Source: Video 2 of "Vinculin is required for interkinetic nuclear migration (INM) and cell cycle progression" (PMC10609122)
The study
The authors use live imaging of slices of embryonic chicken neural tube to ask how nuclei of neural stem cells move between the apical (ventricle) and basal sides of the epithelium, and whether myosin II and the actin-binding protein vinculin play a part.

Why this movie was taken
It is a control, to be compared with blebbistatin-treated and vinculin-knockdown slices. Embryos were electroporated at stage HH12 with a control shRNA (shControl), membrane GFP (green, cell outlines) and H2B-RFP (magenta, nuclei); only transfected cells are labelled. After 8–10 h the tube was cut into 250 µm slices and cultured with DMSO (vehicle). Confocal, 40× objective, one image every 5 min; the printed clock (read as h:min) runs from 00:00 to 08:05. Single panel, labelled APICAL on the left and BASAL on the right; no scale bar. A white line drawn by the authors is the track of one recorded cell.

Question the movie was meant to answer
How does the nucleus of a control cell move along the apicobasal axis over time, and how fast and how directly?

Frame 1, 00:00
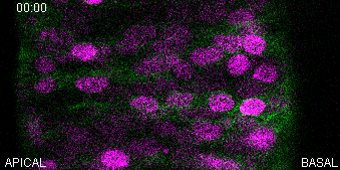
The neural tube wall is a pseudostratified epithelium: each neural stem cell normally spans it as a thin process from the ventricle to the basal surface, and its nucleus shuttles within that process. From other work, nuclei usually move basally in G1, spend S phase away from the ventricle, and return apically in G2 to divide at the ventricular surface, where the centrosome sits. Microtubule motors and actomyosin contraction both contribute, in proportions that vary between tissues, and crowding by neighbours can also push nuclei. This control, with myosin II active and vinculin not targeted, sets the normal speed and directness of that journey.

At the start, the labelled cells hold their H2B-RFP nuclei at every depth, as expected if they are cycling out of step. Several bright nuclei sit close to the basal surface, while others lie midway or near the ventricle. Many are smooth ovals stretched along the apicobasal axis, which fits interphase nuclei squeezed into narrow cells; some basal ones are rounder. I see no clear mitotic figure at the apical surface. Membrane GFP is faint but picks out thin processes along the same axis. A single frame cannot show which nuclei are travelling, or which way, and no track is drawn yet.

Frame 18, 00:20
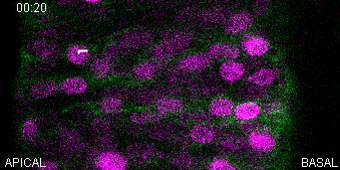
Several nuclei are travelling apically, each at its own pace. The tracked nucleus, already in the apical half, has advanced only a fraction of its own length toward the ventricle and has changed from an oval to a rounder shape. Its neighbour moves further the same way, and a dimmer nucleus midway through the wall covers slightly more than one nuclear length, fastest in the first ten minutes and then slowing. Several nuclei near the basal surface barely move along this axis, so tissue drift cannot explain the apical shifts.

Such independent travel suggests forces acting within individual cells, although local crowding could also contribute. Apical migration fits the G2 return, with actomyosin squeezing from behind or dynein pulling toward the apical centrosome, but neither myosin nor cell-cycle phase is labelled. The tracked nucleus's rounding may precede mitosis, or it may simply be less squeezed or tilted; I see no clear chromosome condensation in it yet.

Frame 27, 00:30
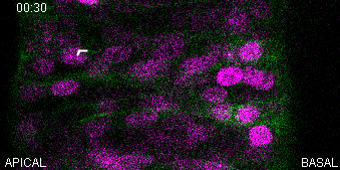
The apical return continues unevenly. The elongated neighbour of the tracked nucleus moves toward the ventricle by about a third of its length in ten minutes, over both five-minute steps, and a dimmer nucleus ahead of it shifts the same way. The tracked nucleus advances much less, and its track is barely longer. The brightest basal nuclei stay near the basal surface, with only small displacements, so the neighbour's advance is still not simple tissue drift.

The tracked nucleus now looks oval again and dimmer, without condensed chromatin. This weakens my earlier suggestion that its rounding preceded mitosis; it was more likely passing deformation or a different optical section. Other nuclei fade while some appear in place, which fits a shift in focal depth, so brightness changes here should not be read as cell-cycle changes.

Unequal progress between close neighbours probably reflects differences in propulsive force or local crowding, but neither is measured here. Mitosis at the ventricle is still not evident.

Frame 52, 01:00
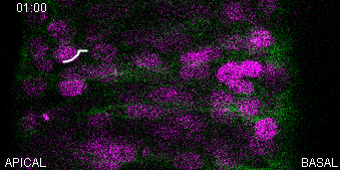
The tracked nucleus has resumed its apical return in a burst. It barely moves until 00:40, advances about 40% of its length toward the ventricle by 00:55, then pauses. The elongated neighbour that outpaced it earlier now makes no apical progress. At 01:00 the whole slice jumps basally by about a fifth of a nuclear length, and sideways by more, so the neighbour's basal shift then is not its own movement. This swap argues against a lasting difference in propulsion between these cells. Intermittent force, or crowding that blocks and then releases a nucleus, fits better, though neither is visible here.

In the basal half, a dim nucleus travels the other way, about one nuclear length toward the basal surface and fastest in the last ten minutes even after allowing for the jump, slipping beside brighter nuclei. Opposite traffic in one region fits cells at different cycle phases, but displacement by neighbours could also explain it.

Beside the ventricle, apical to the tracked nucleus, another cell is probably in mitosis. Its H2B-RFP looks clumped at 00:45 and forms a short bar along the apicobasal axis at 00:50, nearly as long as a nucleus but about a third as wide, as a metaphase plate would look edge-on. It is gone by 00:55 without visible daughters, so this is tentative. A separate tiny, intense H2B-RFP spot looks too small for a plate and may be a chromatin fragment. The tracked nucleus remains an interphase-like oval.

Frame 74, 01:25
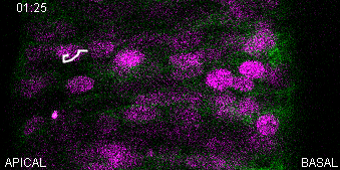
The apical return has stalled. The tracked nucleus makes no net progress toward the ventricle in 25 minutes and holds its lateral place too: the sideways turn in its track is mostly the line catching up with the jump of the whole slice at 01:00. Its elongated neighbour now backs away from the ventricle by about a third of its length, in small steps. A round nucleus at the basal side scarcely shifts, so this is not whole-slice drift. Elastic recoil after a lapse in force, or pushing by neighbours, could reverse a nucleus this way.

In the basal half, a bright nucleus goes the other way: it moves apically by roughly 40% of its length, mostly after 01:10, and separates from a neighbour that stays put. This could be the start of a G2 return or a change in packing; phase is unlabelled.

Near the ventricle, a narrow H2B-RFP bar appears at 01:10 and 01:15 and fades by 01:20. It may be another metaphase plate, or the earlier candidate back in focus; I see no chromatids separating. In the chick spinal cord, mitosis begins a little away from the lumen and finishes against it (PMC6051746), which fits its place. The tiny H2B-RFP spot jitters without growing into a plate, further favouring a fragment.

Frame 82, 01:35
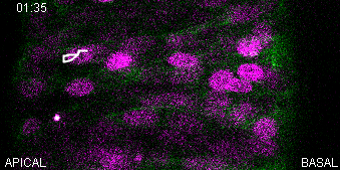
The tracked nucleus has now gone beyond stalling and retreats basally by roughly half its length, mainly after 01:30, with its track looping back beside its earlier path. It is dim and overlaps another faint nucleus here, so I rely partly on the authors' track for its identity. In those same five minutes, the brighter nucleus on its basal side moves apically by about a third of its length, narrowing the gap. The elongated neighbour stops backing away and holds its depth.

Opposite steps in adjacent nuclei rule out slice drift. They also argue against the brighter nucleus simply pushing its neighbour, which should then have moved apically too. Separate forces within each cell, or an exchange of places in a crowded layer, fit better; membrane GFP is too faint to show contacts. The retreat could be recoil after a lapse in apical force, so control migration need not be direct. The nuclei keep interphase-like outlines, with no visible mitosis.

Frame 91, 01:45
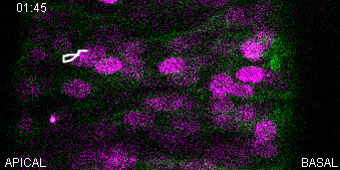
Apical migration now involves two bright nuclei at different depths. The one on the basal side of the tracked nucleus advances by almost half its length by 01:40, then pauses. Another, midway through the wall, covers a similar distance over both five-minute steps and moves relative to a dim neighbour that holds its depth. Most nuclei near the basal surface barely change depth, so slice drift cannot account for these advances. The burst and the steadier movement suggest forces or resistance that vary from cell to cell. Both journeys fit the G2 return, though phase is unlabelled.

The tracked nucleus shows no renewed apical advance. Its track gains no clear new segment, and the dim nucleus nearest it lies slightly further basal, now overlapping the brighter arrival. Its identity is uncertain there, but this still fits nuclei exchanging places in a crowded layer. The elongated neighbour edges apically only slightly. I see no mitosis at the ventricle.

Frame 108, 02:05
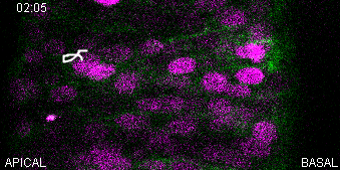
Apical movement has changed hands again. The midway nucleus that was advancing by 01:45 holds its depth until 01:55, then slides basally by about 40% of its length in ten minutes, which weakens my reading of its advance as a committed G2 return. Meanwhile the elongated neighbour near the ventricle gains nearly half its length apically, and a rounder nucleus in the basal half advances about a third, mostly after 01:55, away from a bright neighbour that holds its depth. Opposite movements at the same time again exclude slice drift.

The tracked nucleus makes no apical progress: its track adds only a short hook, first basal and then sideways. The bright nucleus beside it creeps apically and sideways, and their overlap leaves the boundary unclear. Sideways shifts are probably repacking among crowded cells. Reversals without any change in treatment suggest that propulsion in control cells is intermittent, with recoil or neighbour pressure winning between bursts. No mitosis is visible.

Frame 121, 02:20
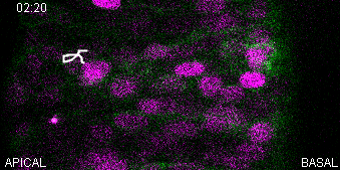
Nuclei in the basal half are trading places. The midway nucleus keeps retreating, sliding another quarter of its length basally, mostly between 02:10 and 02:15, and it becomes longer and flatter as it draws level with the rounder nucleus beside it. That rounder nucleus creeps apically, and its dimmer companion gains about a third of its length the same way. Many nuclei share a small sideways shift, probably of the slice, but drift cannot produce these opposite movements in depth. The midway nucleus probably deforms because it is squeezing through a narrow process between neighbours, although tilt could contribute.

The tracked nucleus still makes no apical progress. Its track gains a short basal and sideways tail while the bright neighbour edges apically, until the two appear as one rounder patch by 02:15. This is overlap, not one rounding nucleus, and it supports exchange within a crowded layer.

The elongated neighbour, by contrast, makes a steady apical run. It gains over half its length in these fifteen minutes, and since 01:35 it has covered about one length toward the ventricle, far more than the slight apical drift of the slice. It then fades, probably leaving the focal plane. This is the movie's best candidate so far for a G2 return, though its arrival is not seen. No mitosis is visible.

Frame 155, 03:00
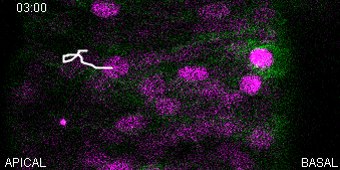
The tracked nucleus now makes its longest directed run so far, and it is basal. Its track extends by about one nuclear length in 40 minutes, slowly at first and fastest after 02:45, leaving it about a length basal to where it began. This net basal journey weakens my first reading of a G2 return; a G1 cell jostled apically before moving basally fits at least as well. The track emerges on the round nucleus from the overlapping patch, so which of the two was tracked earlier remains uncertain.

Two nearby nuclei also travel basally, one by about a length and the other by roughly half. A third nucleus beside them and the midway nucleus hold their depth, so this is not whole-slice drift. Shared movement among neighbours makes local crowding, or passive displacement into freed space, more plausible than independent propulsion alone. The two brightest basal nuclei become rounder without leaving the basal layer, probably from relaxed squeezing or a different optical section. No mitosis is visible.

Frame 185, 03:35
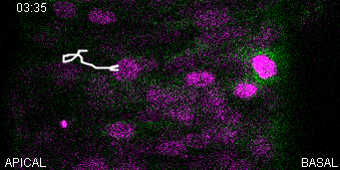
The tracked nucleus pauses, slips back, then resumes its basal journey. After 03:05 it recoils apically by about a third of its length until 03:15, and then advances by nearly a full length by 03:35, mostly after 03:25, for a net gain of under half a length. The short fork in its track records this back-and-forth. In the final burst, neighbouring nuclei shift far less or the other way, so drift cannot explain it. This supports saltatory basal movement, with crowding or pushing by neighbours overcoming resistance intermittently, though internal force remains possible.

Traffic stays mixed: one of its recent basal-going companions continues by roughly half a length, while a nucleus on that companion's apical side creeps apically. At the basal surface, the brightest nucleus elongates across the apicobasal axis by 03:20 and then tilts, while its neighbour flattens and edges apically. Contact between these cells is probably reshaping both nuclei. Mitosis is still not visible.

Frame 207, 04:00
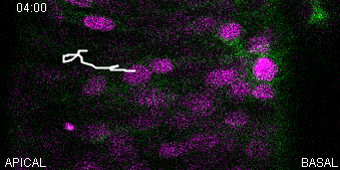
The tracked nucleus continues basally in small steps, gaining roughly 40% of its length by 04:00, mostly after 03:50 and without another reversal. A nucleus nearer the basal surface covers most of a length the same way, about half of it by 03:40, then slows as it approaches the two bright basal nuclei. The brightest of these holds its depth, so drift is not the cause. The slowing probably reflects crowding at the basal layer, though waning force would look similar.

An elongated nucleus nearer the ventricle moves apically by about a quarter of its length by 03:50, while membrane GFP outlines a thin process extending basally from it. This supports a nucleus travelling inside a cell that keeps its basal process; its fading makes its later position less certain.

Several nuclei appear abruptly at 04:00, best explained by a focal shift, which also makes the small basal neighbour's identity uncertain. The brightest basal nucleus rounds up without visible chromatin condensation, and I see no mitosis.

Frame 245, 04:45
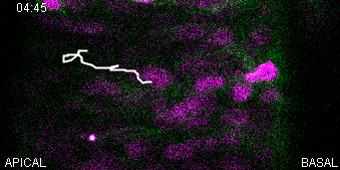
The tracked nucleus keeps working basally, gaining a little over half its length. It creeps until 04:20, and the basal step comes while it overlaps a small basal neighbour that has been edging apically to meet it. By 04:35 the two form one patch, so identity again rests on the track. The track's sideways turn at 04:20–04:30 happens within that overlap; the patch itself shifts sideways only slightly, so it is weak evidence for a detour. Two nuclei approaching and overlapping fit an exchange of places in a crowded layer.

A nucleus close to the basal group moves apically by roughly 40% of its length, mostly by 04:20–04:30, while an adjacent one holds its depth. The brightest basal nucleus tapers from 04:30 and by 04:45 shows an apically pointing lobe. It may be squeezing into its narrow apical process to begin an apical journey, but the focal plane also shifts at 04:45, so a second, overlapping nucleus is possible.

The tiny chromatin spot crept basally by more than one nuclear length between 01:00 and 04:35, while the basal edge of the wall drifted slightly the other way. It then lies half a length further basal at 04:40, more compact and overlapping membrane GFP, so I am less sure it is the same speck. If it is a fragment of a dead cell, neighbours may be carrying or pushing it, a hint that passive displacement operates here.

The zone beside the ventricle has lost most of its labelled nuclei, from about five per frame in the first three hours to fewer than one, and membrane GFP there has also dimmed. Nuclei may have left, but loss of focus is likely too, so mitosis at the ventricle could now go unseen.

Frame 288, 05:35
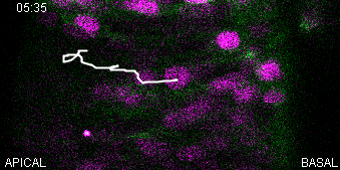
The tracked nucleus completes another basal step and then stops. It moves basally by more than half its length between 04:45 and 05:00, rounding up as it arrives, then roughly holds its depth. The track lengthens further mainly because its end catches up from the nucleus's edge to its middle. A dim nucleus remains behind, close to where the tracked nucleus lay before the overlap, so the merged patch at 04:45 held two nuclei that have now separated. The images alone cannot show which of them carried on; the authors' track follows the basal one. Rounding after the step fits release from a narrow stretch, though optical section could contribute.

Just ahead, an elongated nucleus moves basally by about half its length, mostly by 05:10, until it abuts a nucleus that hardly shifts, consistent with basal crowding. Near the ventricle, a bright nucleus travels basally by more than a length, in bursts after 05:00. This could be G1 departure, but its birth was not seen.

The brightest basal nucleus loses its apical lobe by 05:00 and stays put, so my suggested apical departure was wrong; overlap or transient deformation fits better. No mitosis is visible.

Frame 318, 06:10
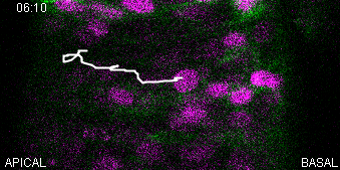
The tracked nucleus makes one more short basal step, then pauses just short of the basal crowd. It holds its depth until 05:50, gains about a third of its length by 06:00, and barely moves afterward. The nuclei ahead hold their depth during that step, so the gap narrows. Crowding may be limiting further travel, although a drop in force would look the same. Its smooth, round outline still fits interphase.

Near the ventricle, the nucleus that was leaving basally gains roughly another third of its length by 05:45, then stalls.

Many nuclei change brightness abruptly at 05:55, best explained by a focal shift. The long nucleus midway through the wall then resolves into a bright nucleus and a dimmer one, so some of its apparent stretching was probably overlap. The bright basal nucleus gains a second lobe, again probably an overlapping neighbour rather than division, since I see no condensed chromosomes. The chromatin spot fades from 05:50, probably leaving the plane rather than dispersing.

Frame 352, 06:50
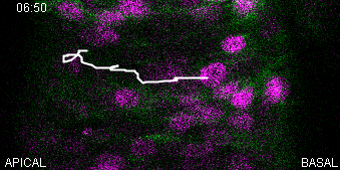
The tracked nucleus resumes its basal journey and enters the crowd that I suggested was limiting it, so that barrier was at most temporary. It gains slightly more than one length in 40 minutes without a reversal. It creeps at first, speeds up after 06:20, hesitates by 06:40, then makes its largest advance by 06:50, tilting as it slips beside the elongated nucleus ahead. That nucleus had moved basally by about 40% of its length by 06:30, then stopped against a bright neighbour that barely changes depth. The tracked nucleus keeps going after this halt, so it probably finds a gap beside the blockage. Internal force or pressure from behind could drive it.

At the basal surface, the apical lobe of the bright patch slides basally until the patch lies across the apicobasal axis. This supports two overlapping nuclei repacking side by side. Tiny H2B-RFP specks reappear intermittently near the ventricle, consistent with fragments crossing the focal plane. The tracked nucleus remains interphase-like, and I see no mitosis.

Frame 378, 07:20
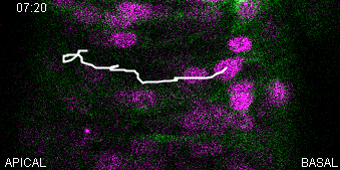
The tracked nucleus settles deeper among the basal nuclei by passing between them. It gains a little over half its length basally in small steps without a reversal, angling sideways into the gap between a bright nucleus on one side and a pair on the other. By 07:20 it is elongated with a tapered basal tip, which probably means it is squeezing into a narrow stretch of its process.

The elongated nucleus that had halted against its bright neighbour slides basally too, until the two lie side by side, so that blockage was also temporary. A dimmer nucleus follows the tracked one at a similar pace from 07:00, and two others nearer the ventricle also advance. The bright member of the pair holds its depth, so simple slice drift does not explain this. Such shared basal flow supports crowding, with pressure from behind or movement into freed space, although forces within each cell remain possible. I see no mitosis, and the chromatin spot stays in place.

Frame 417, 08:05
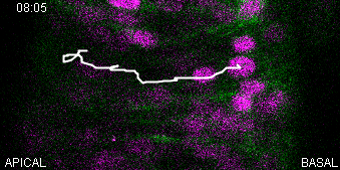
The tracked nucleus ends its basal journey level with the nuclei of the basal layer. It gains about half its length, mostly by 07:25–07:35, then rounds up and barely changes depth for the last half hour while the track's tip only hooks slightly. The stop fits a nucleus packed against neighbours or no longer propelled. Overall it has travelled about six nuclear lengths basally, nearly all after 02:20 and in bursts, so control movement is slow and intermittent but, once under way, mostly persistent. This best fits G1 movement, though cell-cycle phase is unlabelled and its own division was not seen.

The basal pair separates into two ovals, confirming overlap rather than division. The dimmer follower creeps basally, and a bright nucleus nearer the ventricle gains most of a length, with a brief setback at 07:40, so basal traffic continues behind the tracked cell.

Two chromatin specks coexist at 07:35 and 07:50: one where a spot has sat since about 05:00, and another about a nuclear length further basal. The basal one, seen again at 08:05, is therefore not evidence that the first was carried there.

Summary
Neural stem cells span the neural tube wall, and each nucleus moves along its narrow process through a crowded layer. In this control slice, the tracked H2B-RFP nucleus first went about one nuclear length apically by 00:55, perhaps a fifth of it slice drift, then stalled. It stepped back basally around 01:35, lingered among overlapping neighbours until about 02:20, then travelled basally. That journey alternated bursts and pauses: a recoil at 03:05–03:15, bursts at 03:25–03:35 and 04:45–05:00, a pause after 05:00, and about two lengths without reversal from 06:10 to 07:35. It slipped between basal nuclei and stopped after 07:35. Other nuclei moved both ways, including an apical run of about one length by its neighbour (01:35–02:20), often beside nuclei holding their depth, so whole-slice drift cannot explain the traffic. Deformation and temporary blockages suggest that packing gates movement, perhaps together with force inside each cell; neither was measured. The journey fits basal movement in G1, but cycle phase is unlabelled. Plate-like chromatin near the ventricle at 00:50 and 01:10–01:15 probably marks mitosis in other cells.

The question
The movie answers it partly. The control nucleus crosses a little over half the visible wall, about six nuclear lengths net, ending in the basal layer. Its main run, from about 02:20 to 07:35, averages slightly over one length per hour, and over twice that in bursts; without a scale bar I cannot give a measured speed in micrometres. Along the drawn track, net apicobasal displacement is about 0.7 of the distance travelled overall, because of the early reversal, and about 0.9 for the main run. Part of the early loop's sideways width comes from a jump of the slice at 01:00. Overlaps near 01:35–03:00 and 04:10–05:00 leave identity resting on the authors' track; at the second, the nucleus left behind could be the original one. One tracked control cell cannot give typical behaviour or show what myosin II or vinculin does.

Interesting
1. The nucleus reverses before its long basal run. It may be jostled until a directed force or a free path appears. In chick spinal cord, about half of newly born nuclei stay near the lumen at first while others leave fast (PMC6051746), so a slow-leaving G1 nucleus is another possibility. The track shows the reversal, but its cause is uncertain. A cell-cycle reporter with dense nuclear labelling could separate cycle-timed force from crowding.

2. Passive basal flow may contribute. Followers advanced behind the tracked nucleus, and a tiny chromatin spot followed from 01:00 to 04:35 crept basally by more than a nuclear length while the wall's basal edge drifted slightly apically. Confidence is low: after 04:40 its identity is unsure, and two specks coexist later. Injected inert beads, tracked in 3D with all nuclei and the ventricular surface, would measure flow and local tissue drift.

3. The zone beside the ventricle empties of labelled nuclei after about three hours, from about five per frame to fewer than one. The transfected cells may have moved basally together, or this side of the slice may have left focus, since membrane GFP dims there too; I cannot tell which. Later divisions could therefore be missed, and the tracked nucleus could be a stem cell in G1 or S phase or a differentiating neuron. Imaging in 3D with a neuronal reporter, followed by EdU and phospho-histone H3 staining, would test this.

